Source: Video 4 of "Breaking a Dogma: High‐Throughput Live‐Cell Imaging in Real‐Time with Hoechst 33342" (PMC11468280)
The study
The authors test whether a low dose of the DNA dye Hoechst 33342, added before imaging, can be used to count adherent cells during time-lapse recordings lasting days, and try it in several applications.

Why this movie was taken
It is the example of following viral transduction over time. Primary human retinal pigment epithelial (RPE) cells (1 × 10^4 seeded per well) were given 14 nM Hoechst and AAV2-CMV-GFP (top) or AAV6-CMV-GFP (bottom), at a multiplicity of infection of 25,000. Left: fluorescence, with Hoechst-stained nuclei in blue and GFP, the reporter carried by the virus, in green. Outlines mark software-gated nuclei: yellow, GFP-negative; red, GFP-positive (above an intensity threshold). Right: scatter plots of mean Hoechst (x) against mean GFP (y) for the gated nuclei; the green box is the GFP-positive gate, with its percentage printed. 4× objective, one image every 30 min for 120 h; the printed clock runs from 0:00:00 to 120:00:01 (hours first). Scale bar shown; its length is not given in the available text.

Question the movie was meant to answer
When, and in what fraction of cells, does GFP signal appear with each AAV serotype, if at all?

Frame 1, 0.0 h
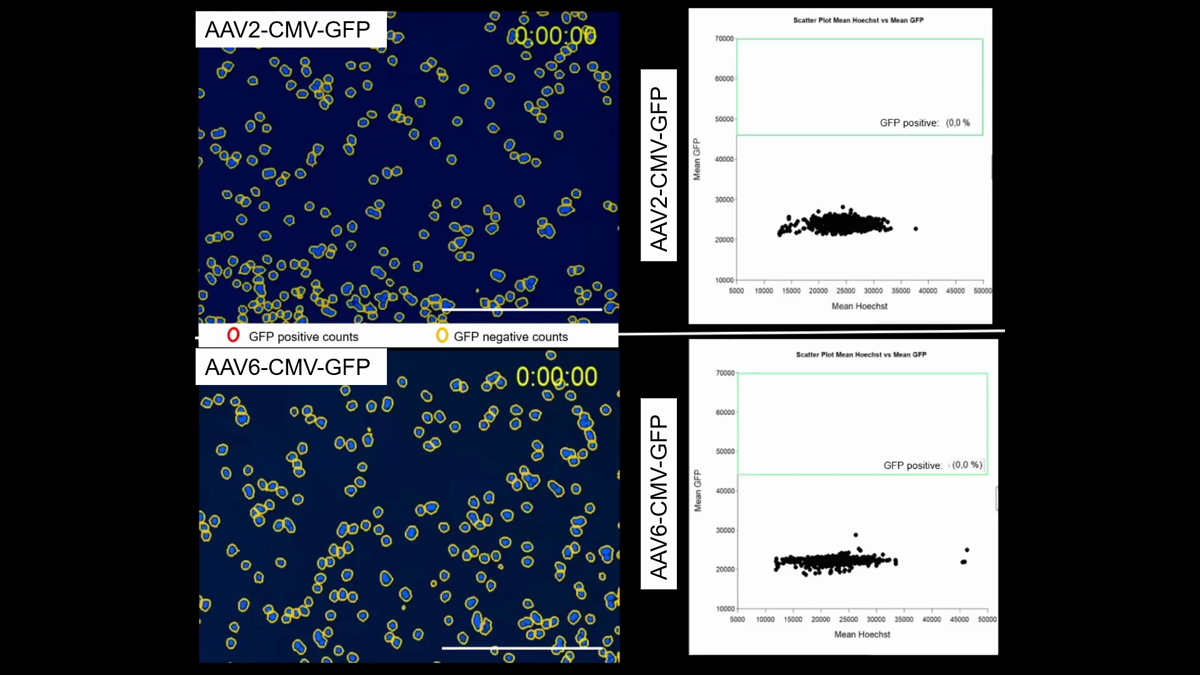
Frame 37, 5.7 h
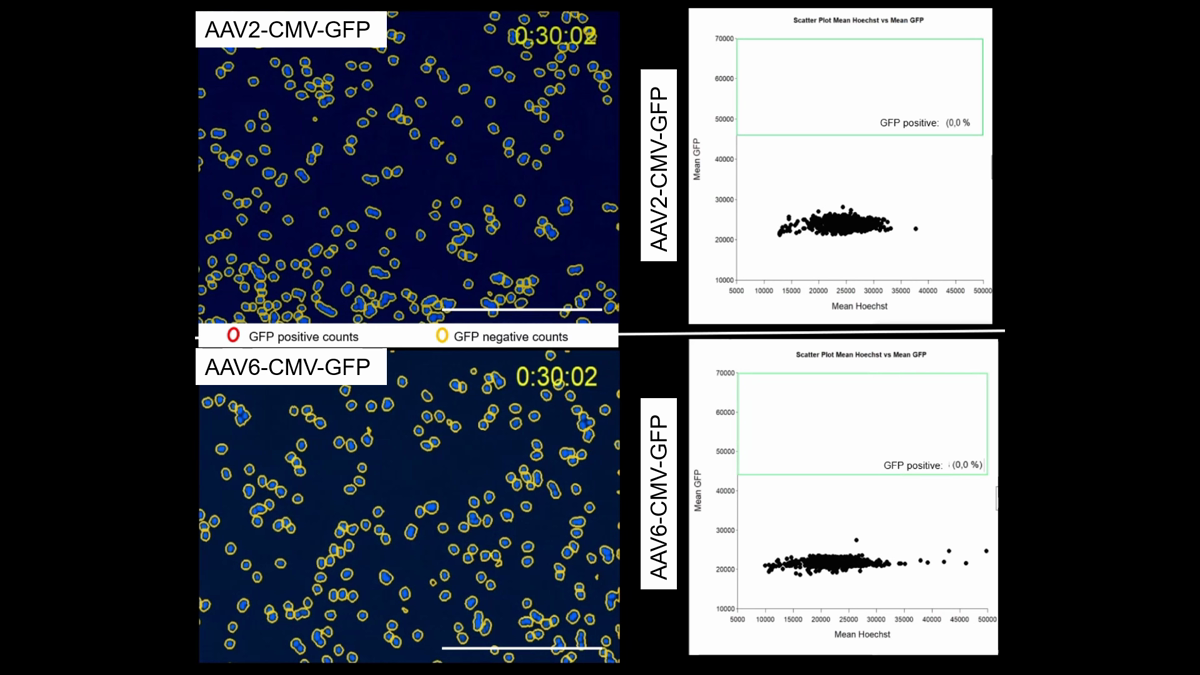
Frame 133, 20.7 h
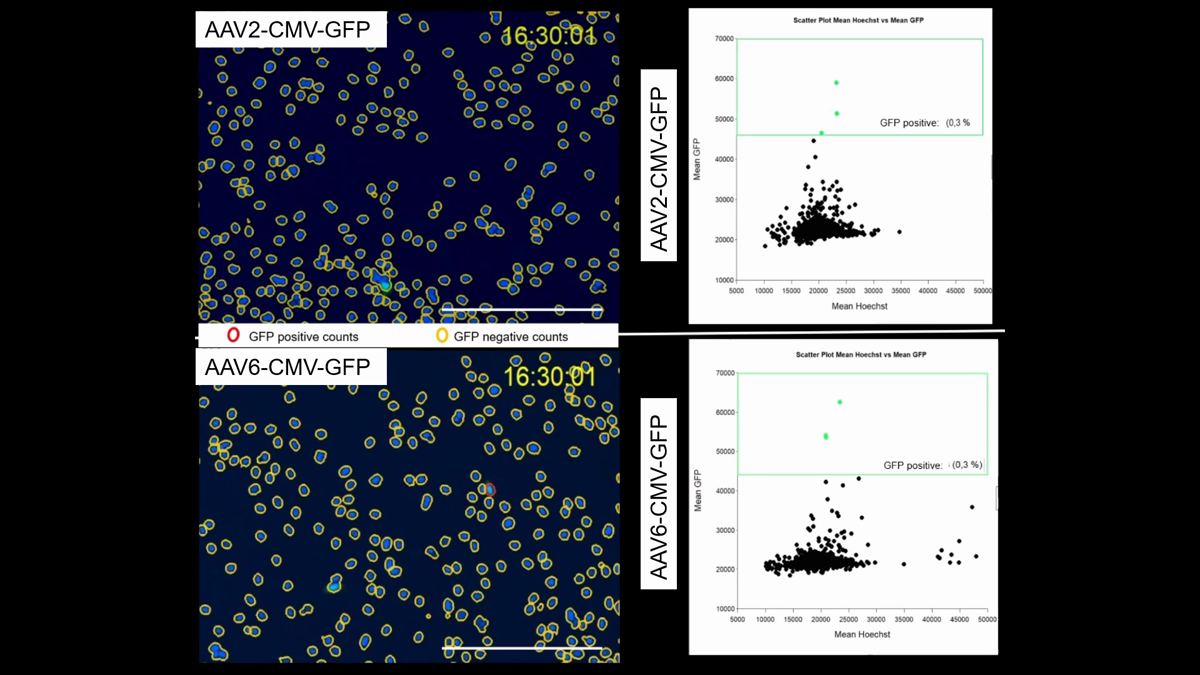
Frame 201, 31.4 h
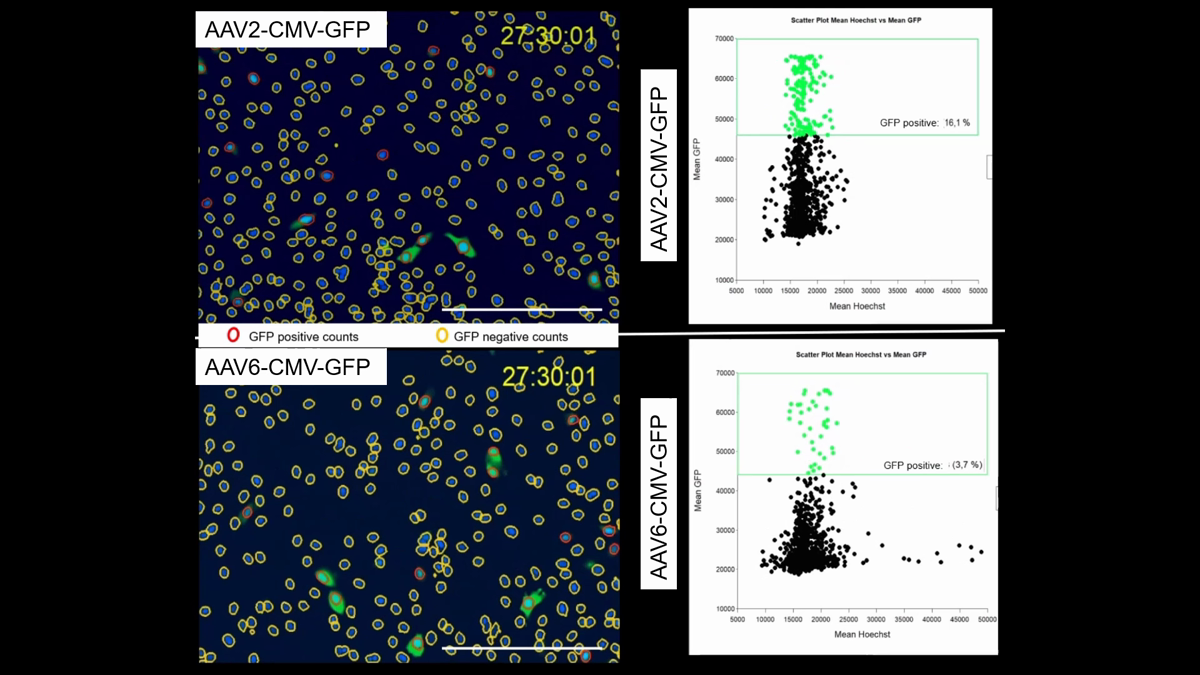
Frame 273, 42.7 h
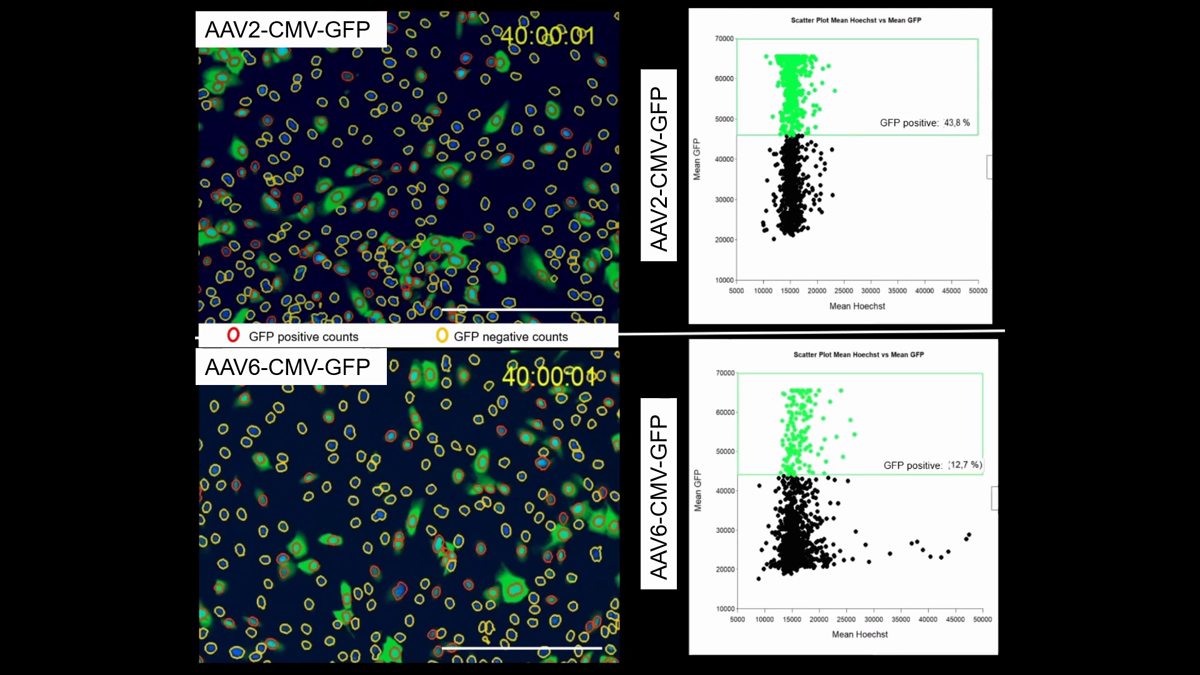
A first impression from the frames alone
A few AAV6 nuclei stay Hoechst-bright while the main population loses about half its mean signal. Seen: the main AAV6 Hoechst band falls from about 23,000 to 12,500, yet a sparse tail still reaches 40,000-50,000 at the end. It is present from the first plot, before any GFP, and has no AAV2 counterpart of similar size. Inference: simple bleaching, lamp drift or a uniform optical change should lower bright objects too. Living cells may be exporting or diluting dye while compacted or dead chromatin retains it. The tail would then act as an accidental internal control. Against this, tail members come and go, so newly condensed nuclei could replace faded ones, and the axis ends at 50,000, hiding how bright the brightest were. Because it is there at 0 h, it is not an effect of AAV6 expression.

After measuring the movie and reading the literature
A steady handful of very bright dots remains
While the blue DNA stain in ordinary retinal cells fades over five days, about six very bright dots appear in every plot of one virus group, but the movie cannot show whether they are nuclei, or the same objects throughout.

The test this finding most needs, following single bright objects, cannot be done here. The plots pool four wells, only part of one is displayed, and in that field spots above blue level 200 fall from 145 to none or one after 48 h. Dots linked from plot to plot form no more long tracks than shuffled data, 9 against a mean of 9.6, and a displacement test with a working AAV2 control was undecided. A death dye, fixed cells and an export inhibitor are absent from this experiment.

What is seen is a population result. Cells given a small dose of Hoechst grow dimmer: the AAV6 median drops from 21,898 to 12,681 in five days. Meanwhile an average of 6.3 to 6.7 dots per plot lie above 35,000 in all five time windows. AAV2 has 0.7 in the first window and none in the other four, whether or not GFP-positive dots are counted. The brightest AAV2 dots fade from 36,000-38,000 to 24,000 by 31 h, so the measurement does detect fading bright nuclei.

This does not exclude common fading. The axis ends at 50,000, and brighter hidden objects could move down into view; new objects could also replace old ones. The first reader's inference, that the tail rules out bleaching or drift, therefore goes too far.

The link to AAV6 is probably incidental. Dots precede GFP, and Figure 4e shows 9 such dots in an AAV2 selection at 72 h, 7 of them GFP-positive. That mix argues for well-to-well variation and somewhat against inert debris. In Video S3, untreated Tenon cells gain PI-negative bright dots, 1 to 5 above 24,000, but the drug arm goes 2 to 0 and the main band does not halve, so the contrast itself does not repeat. Most PI-positive dead nuclei there have ordinary brightness (99th percentile 21,649), against leaky dead chromatin as the source, in another cell type.

The counting gate is permissive. I favour a mixed class of remnants, clumps and debris, at about 0.5. The cause of the main decline is untested: export, dilution and bleaching all remain. The nearest opened work reports condensed nuclei present from the start of Hoechst time-lapse and variable dye export by living cells. The paper plots the tail without discussing it. Six or so dots among several hundred hardly affect the reported percentages, so the interest is low.

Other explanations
1. Dead or condensed chromatin retains dye while living cells lose it (first reader): about 0.2. For: AAV2 bright nuclei fade and the AAV6 tail count does not. Against: in S3 MMC, PI-positive dots have median Hoechst 15,073 and 99th percentile 21,649, so membrane-leaky dead nuclei are not the far-bright class there; another cell type, and PI-negative condensed nuclei remain possible. No efflux test.
2. Continual replacement by newly condensed or newly clumped objects: about 0.3, overlaps the best explanation; individual tracks do not beat shuffling.
3. Common fading refilled from above the axis: not excluded. On the raw scale 35,000 at 120 h corresponds to about 60,000 at the start, above the axis and below a 16-bit limit, so hidden objects could move into view. If background near 10,000 is subtracted it would need values beyond the sensor range, so it is less likely (about 0.15). My first draft wrongly called uniform fading excluded.
4. Touching or overlapping living nuclei: possible for 15,000-25,000, unlikely to give 40,000 when single nuclei are near 12,500 (inference).
5. RPE pigment or lipofuscin autofluorescence: untested; pigment at passage one is noted.
6. Plot-drawing artefact: unlikely; dots have single-marker size and change between plots.

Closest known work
Nearest opened: PMC3599614 (passages), Hoechst time-lapse of neurons: condensed PI-positive nuclei already present at time 0 and condensed PI-negative nuclei after staurosporine. Same: abnormal nuclei present from the start and followed live with Hoechst. Differs: 6 h, nuclear size, no measurement of dye loss. PMC6123973: Hoechst saturates in about 100 min, living cells export dye to differing degrees, touching nuclei are sometimes scored as one; no multi-day fading. PMC9727632 (passages): Hoechst image set, nothing relevant in the passages. PMC5381900 (abstract only): ABCG2 exports Hoechst. PMC11468280 (source): plots but does not discuss the tail. Left as new: only the count of a non-declining bright tail beside a fading main band over five days. Six searches found no paper on that, which is too few to claim absence.

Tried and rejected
Linked-track slopes (7 of 7 tracks of 10+ plots fade slower than the main band, median -0.0017 against -0.0136 per h) are not used, because such tracks are no commoner than in shuffled plots and linking favours small steps. First lag-1 match test (0.46-0.52) was inflated by repeated plots and a wide window; redone. Displacement test undecided. First S3 count above 22,000 (2-10 dots) partly caught the main-band edge, whose 90th percentile reaches 21,910; redone above 24,000. Locating tail objects in the displayed field: none found. AAV6-specific effect: rejected from Figure 4e.

